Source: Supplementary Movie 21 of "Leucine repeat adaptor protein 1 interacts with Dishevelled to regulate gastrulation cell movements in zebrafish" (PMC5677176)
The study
The authors study Lurap1, a protein they test as a partner of Dishevelled in Wnt/PCP signalling, by altering Lurap1, Dishevelled or the kinase JNK in zebrafish embryos and filming cell shape, protrusions and movement during gastrulation.

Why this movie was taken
It belongs to a set of three on the centriole/MTOC (microtubule organising centre) in living notochord cells: wild type, maternal-zygotic lurap1 mutant, and wild type overexpressing constitutively active JNK (caJNK, from injected mRNA). By file order this is the caJNK one. Labelled cells were transplanted into unlabelled recipients and imaged at about 90% epiboly. Red: nucleus (Histone2B-RFP) and cell membrane (mRFP). The centriole was labelled with centrin4-GFP; the blue dot and line are not explained, but are probably the added centriole mark and its track. Anterior is probably up. 30 frames; the methods give 15 or 30 s intervals, without saying which applies here. No clock or scale bar is visible in the two frames seen.

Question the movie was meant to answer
Where is the centriole relative to the nucleus in this cell, and does its position change over time?

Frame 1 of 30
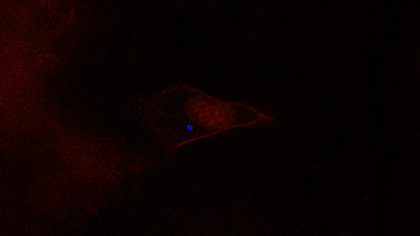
This notochord cell is already polarised, with a narrow tip at one end and a broad opposite end, its long axis lying roughly mediolateral if anterior is up. In other zebrafish work, notochord cells elongate this way late in gastrulation, pull between one another and so narrow and lengthen the body axis. Wnt/PCP signalling through Dishevelled orients that behaviour, and JNK is one kinase acting downstream. The centriole sits at the core of the MTOC, so its place relative to the nucleus reports how the microtubule array is polarised. Earlier studies found MTOCs biased toward the posterior side of gastrula cells, dependent on Wnt/PCP. If this is the caJNK cell, the test is whether excess JNK activity disturbs that placement.

Here the mRFP membrane converges on a sharp tip, while the broad end is faint, perhaps a thin protrusion or membrane leaving the focal plane. The Histone2B nucleus is a single oval with no condensed chromosomes, so the cell appears to be in interphase. The marked centriole, with a trace of centrin4-GFP beside the dot, lies just off the nucleus, toward the broad end and probably slightly posterior. One frame cannot show whether that position is held.

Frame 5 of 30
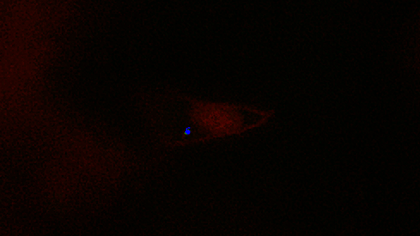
The centriole holds its place on the broad-end, probably posterior, side of the nucleus, while the nucleus slides a little toward the narrow tip. Over these four intervals, 1 to 2 minutes at the stated rates, the nucleus shifts tipward and slightly posterior, and the space between it and the tip shortens. The centriole drifts away from the tip and slightly posterior, then steps partly back, leaving a short, bent track, so the gap between them widens mainly because the nucleus moved.

Nuclear movement of this kind is probably driven by actomyosin squeezing or by microtubule motors linked to the nuclear envelope; the movie does not separate these. The mRFP outline at the broad end has faded, so some of the apparent nuclear shift may come from a change in focal plane. The small centriole excursion could be jitter within the microtubule array. So far, nothing shows the centriole relocating to another side of the nucleus.

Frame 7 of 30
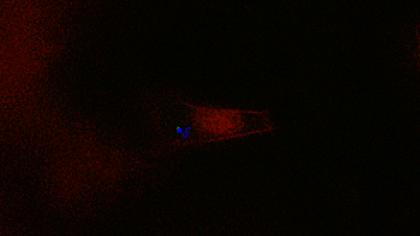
The centriole is now moving on its own, farther from the nucleus toward the broad end, while the nucleus stays nearly still. It first shifts posteriorly, close to the posterior membrane, then turns back anteriorly and away from the nucleus, leaving a V-shaped track. The centrin4-GFP spot stays beside the mark, so the track follows a real structure. These two steps exceed the earlier wobble, which weakens the jitter explanation. Motors pulling on microtubules anchored at the cortex could produce such excursions, as could flow of the surrounding cytoplasm; neither is visible here.

The centriole has not changed sides: it remains toward the broad end, but now lies less posterior of the nucleus than it did one frame ago. Whether caJNK loosens its placement cannot be judged from one cell without the wild-type comparison.

Meanwhile the narrow tip becomes blunt, its mRFP edges now ending apart. The cell is probably remodelling its tip, though a shift in focal plane could contribute.

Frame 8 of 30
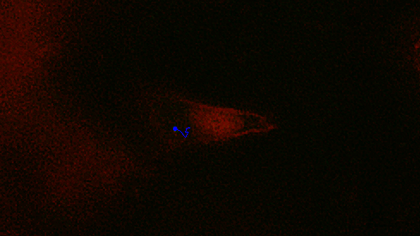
The centriole keeps moving away from the nucleus toward the broad end, but with a shorter step than the last one and only a slight anterior component. The nucleus hardly moves, so the wider gap between them comes mostly from the centriole. Two successive steps in the same general direction look more like a sustained pull or drift than random jitter, with cortically anchored motors or cytoplasmic flow still the likely candidates. The centrin4-GFP spot is now almost hidden by the mark, so this small step is less independently confirmed. The centriole remains on the broad-end side, slightly posterior of the nuclear centre.

At the opposite end, the anterior membrane bends inward and the tip is pointed again. The blunting I noted earlier was therefore brief, not lasting remodelling: the cell may be flexing its tip through cortical actomyosin or contact with unlabelled neighbours, or the focal plane may have shifted and returned.

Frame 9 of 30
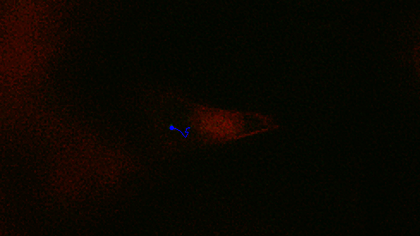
The centriole takes a third successive step away from the nucleus toward the broad end, with only a slight anterior component. The nucleus moves a little the opposite way, tipward and posteriorly, so this time both widen the gap. The anterior and posterior membranes beside the nucleus shift posteriorly too, so the nucleus is probably being carried with that part of the cell, whereas the centriole moves against it. That argues against simple drift of the whole cell and favours a force on the centriole itself, perhaps motors pulling its microtubules, though local cytoplasmic flow remains possible.

The centrin4-GFP spot shows again at the anterior edge of the mark, supporting the step as real. The centriole is now nearly level with the nuclear centre along the anterior–posterior axis, so its posterior offset has almost gone, while its broad-end bias has grown.

The posterior membrane near the tip straightens; the anterior one dims, perhaps leaving focus.

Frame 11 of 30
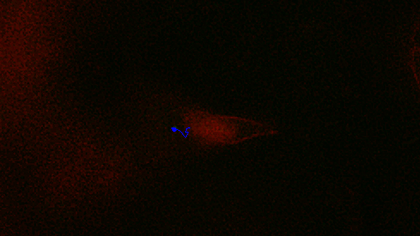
The centriole's outward run ends: it pauses, then takes a small step back toward the nucleus, while the nucleus itself moves toward the broad end and somewhat posteriorly. The gap between them narrows, mostly through the nucleus. The tip stays almost in place and the space between it and the nucleus lengthens, so the nucleus is moving within the cell rather than riding with the whole cell. Actomyosin squeezing from the tip side could push it, or microtubule motors could draw nucleus and centriole together; neither is visible. The centriole's run now looks like a bounded excursion, which weakens my idea of a sustained pull.

The centriole remains on the broad-end side, about level with the nuclear centre, and centrin4-GFP still edges the mark. The anterior membrane is continuous again, tapering smoothly to the tip, so its dimming was temporary. A neighbouring labelled cell's membrane also becomes clearer, so a focal shift may exaggerate the nuclear movement.

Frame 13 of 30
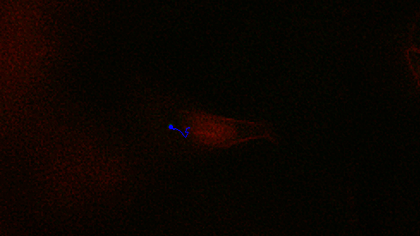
The centriole only regains its outermost position. It takes two small steps toward the broad end and anteriorly, the second shorter than the first, and ends about level with the point where it turned back. Each step is no longer than the earlier wobble, and neighbouring labelled cells shift by about as much, so nothing here calls for a renewed pull on its microtubules. The nucleus nearly holds its mediolateral place, so the gap widens slightly but stays short of its maximum in frame 9. The nucleus also shifts a little posteriorly, which together with the centriole's anterior steps leaves the centriole slightly anterior of the nuclear centre: its initial posterior offset has been lost while its broad-end bias persists. A little centrin4-GFP still edges the mark.

The cell opens its narrow tip again: the mRFP edges separate, and the posterior one ends in a short, posteriorly bent extension. Because the blunting recurs and lasts both frames, the tip is probably extending a small protrusion or repeatedly remodelling its contacts with neighbours. A neighbouring membrane also sharpens, so a focal shift may contribute.

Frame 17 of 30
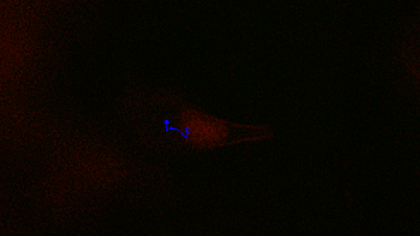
The centriole has jumped anteriorly, probably its largest single step so far. For three frames it crept slightly outward and posteriorly, returning level with the nuclear centre; then, within one interval, it moved almost straight anteriorly, with hardly any mediolateral shift. It now lies clearly anterior of the nuclear centre while keeping its broad-end bias. A slow creep followed by a turn and quick step could mean that the balance of microtubule pulling forces shifted, but the mark hides centrin4-GFP after the jump and the cell is dimmer, so a focal shift or tracking error could contribute.

Meanwhile the nucleus moves steadily toward the broad end, farther than the centriole does in that direction, so their mediolateral gap shrinks. The tip retreats only slightly, leaving a longer, narrower neck behind the nucleus. Actomyosin squeezing in the neck could push the nucleus out, or the neck may narrow passively as it leaves. The tip's bent extension is gone; its shape changes from frame to frame, fitting repeated remodelling.

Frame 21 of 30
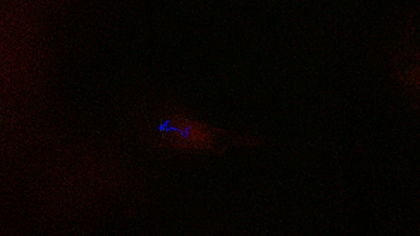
The centriole makes a back-and-forth excursion instead of relocating. After its anterior jump it edges a little further anteriorly and toward the nucleus, steps outward and posteriorly, and then returns, while the nucleus shifts anteriorly too. Centrin4-GFP reappears beside the mark at the anterior position, so the jump was probably real but was not held. Changing pulls on its microtubules could cause this. The last outward and posterior step, though it looks like another swing, is different: nucleus, tip and the labelled cells on both sides all shift posteriorly with it by a similar large amount, so the whole tissue or field moved and the centriole's place relative to the nucleus hardly changes.

Over the last two intervals the nucleus moves toward the broad end by nearly a third of its length, and with little net centriole movement in that direction their gap shrinks. The tip follows part of the way, so this looks more like cell movement than the nucleus squeezing out of a fixed neck. The narrow end first converges to a point, then dims with the whole cell, making the final nuclear edge uncertain. The centriole stays on the broad-end side, slightly anterior of the nuclear centre.

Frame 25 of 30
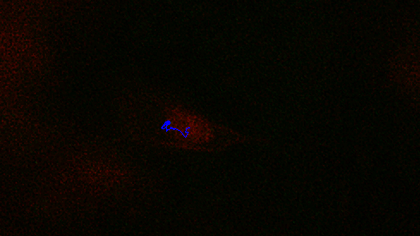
The centriole lingers on the broad-end side for two intervals, then edges back toward the nucleus. The first return step is mainly toward the nucleus, while the nuclear edge and tip hardly move. Microtubule pulling or a tether to the nuclear envelope could do this, but the step is no longer than the earlier wobble and neighbouring labelled cells shift slightly the same way, so it is weak evidence for a force on the centriole. The next step is mostly anterior, and the nucleus, posterior membrane, tip and labelled cells on both sides shift anteriorly by about the same amount, so the whole tissue or field moved and the centriole did not change its anterior–posterior place in the cell. It remains anterior of the nuclear centre on the broad-end side, now close to the nucleus. Centrin4-GFP is not distinct beside the mark after the return, so these steps rely on the tracking.

The mRFP edges of the narrow end sharpen, so its earlier dimming was temporary. They then meet closer to the nucleus, leaving a faint thread beyond. The cell is probably drawing its neck in around a thin protrusion or a remaining attachment, though the late dimming could hide part of the tip.

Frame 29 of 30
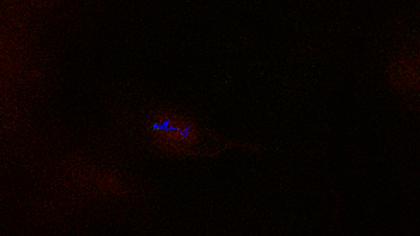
The nucleus and centriole are now travelling together toward the broad end. Most of this happens in the first interval, when the nucleus moves somewhat farther than the centriole. Neighbouring labelled cells shift the same way in that interval, but less than half as far, so field or tissue movement explains only part of it; linkage through microtubules or shared cytoplasmic flow could explain the rest. The centriole also steps posteriorly, almost level with the nuclear centre, by more than the neighbours do. It then turns back anteriorly and makes two shorter outward steps; the nucleus keeps pace with the first and nearly stops for the second. Centrin4-GFP reappears around the mark at the end, so its outward position is real.

The centriole keeps its broad-end side and again lies slightly anterior of the nuclear centre. Its mediolateral bias thus persists while its anterior–posterior offset fluctuates.

The membranes of the narrow end converge closer to where the nucleus was, and the thread beyond becomes clearer, supporting neck narrowing over mere dimming. The cell body is probably pulling away from a thin protrusion or attachment.

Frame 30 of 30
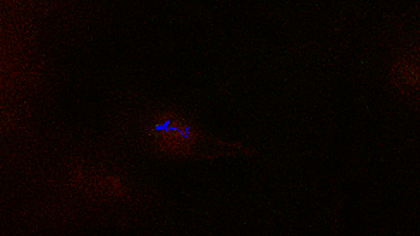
The centriole takes one small step back toward the nucleus, ending on the broad-end side and still somewhat anterior of the nuclear centre. Centrin4-GFP edges the mark, but a step this short is no more than the earlier wobble and implies no new force.

Over the 29 intervals, about 7 to 15 minutes at the stated rates, the centriole's net travel in the image is almost purely mediolateral, toward the broad end. Relative to the nucleus it changes from posterior to slightly anterior of the centre. Most of that change came by frame 13, when the nucleus shifted posteriorly and the labelled neighbours did not. Since then the neighbours and the cell's own tip have shifted posteriorly while nucleus and centriole nearly kept their level, so the level start and end of the track do not show that the centriole stayed put in the tissue: relative to those neighbours it moved anteriorly. The broad-end bias lasts; a posterior bias does not, though one cell cannot show that caJNK caused this.

The mRFP edges of the narrow end now stay apart farther from the nucleus, and the thread is no longer distinct. That weakens my reading of the cell pulling away from an attachment: reversible tip remodelling or a focal shift fits better.

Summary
Notochord cells elongate mediolaterally and intercalate, which lengthens the body axis. The centriole, core of the MTOC, reports how their microtubules are polarised. This cell, probably expressing caJNK, stays in interphase with a narrow tip and a broad end. Times assume 15–30 s intervals.

At the start the centriole lies on the broad-end side of the nucleus, about level with its posterior edge. By frame 9 (2–4 min) it has moved out toward the broad end while the nucleus has shifted slightly toward the tip, so the distance between centriole and nuclear centre roughly doubles. From frame 10 to the end (7–14.5 min) the nucleus travels toward the broad end by about one nuclear length, farther than the centriole, and the distance falls to below its starting value. Meanwhile the centriole creeps outward with small reversals, with a quick anterior step by frame 17 and a back-and-forth excursion by frame 20.

By frame 13 the nucleus has shifted posteriorly past the centriole, which stays on the slightly anterior side. Some later steps are not the centriole's own: at frames 21 and 25 nucleus, tip and labelled neighbours shift along the anterior–posterior axis together with it. Microtubule pulling, actomyosin squeezing or cytoplasmic flow could drive the movements within the cell; the movie shows none of them directly.

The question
The centriole stays on the broad-end side of the nucleus throughout, so its mediolateral side is stable, although its distance from the nucleus grows and then shrinks (frames 1, 9, 13, 21 and 30). Its anterior–posterior position does change: posterior of the nuclear centre in frame 1, near level around frames 9–11, and slightly anterior in frames 21 and 30. Most of this change comes by frame 13 from the nucleus shifting posteriorly while neighbours do not. Over the whole movie the neighbours also end up posterior, so relative to them the centriole has moved anteriorly even though its track ends level in the image.

In the first movie of the set, presumably wild type, the centriole stays posterior of its nucleus in the frames sampled, swinging only mediolaterally. In the second, presumably the mutant, it stays on one mediolateral side, as here. These identities rest on file order, direction depends on anterior being up, and dimming makes the late nuclear centre uncertain. One cell per condition cannot show that caJNK caused the lost posterior bias.

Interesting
1. The centriole moves first and the nucleus follows. In migrating neurons the nucleus follows the centrosome, a movement that depends on dynein (PMC7362644); similar coupling may act here. Confidence is moderate for the sequence, low for the mechanism. Imaging microtubules and nuclear envelope in 3D, then blocking dynein or the LINC complex, would test it.

2. The nucleus shifts posteriorly early while the centriole ends almost at its starting level, and later neighbours and tip move posteriorly while both hold. Microtubules anchored at the broad-end cortex might hold the centriole, or the cell might be turning or tilting through the focal plane. Confidence is low to moderate. Volumetric tracking against neighbouring cells, with laser cutting of microtubules, would separate these.

3. The narrow tip repeatedly opens, sharpens and sends out short extensions, which suggests reversible protrusion or contact remodelling. Confidence is low, because focus and brightness vary. F-actin and cadherin reporters in z-stacks, with neighbours labelled, would show which occurs and whether it coincides with nuclear movement.

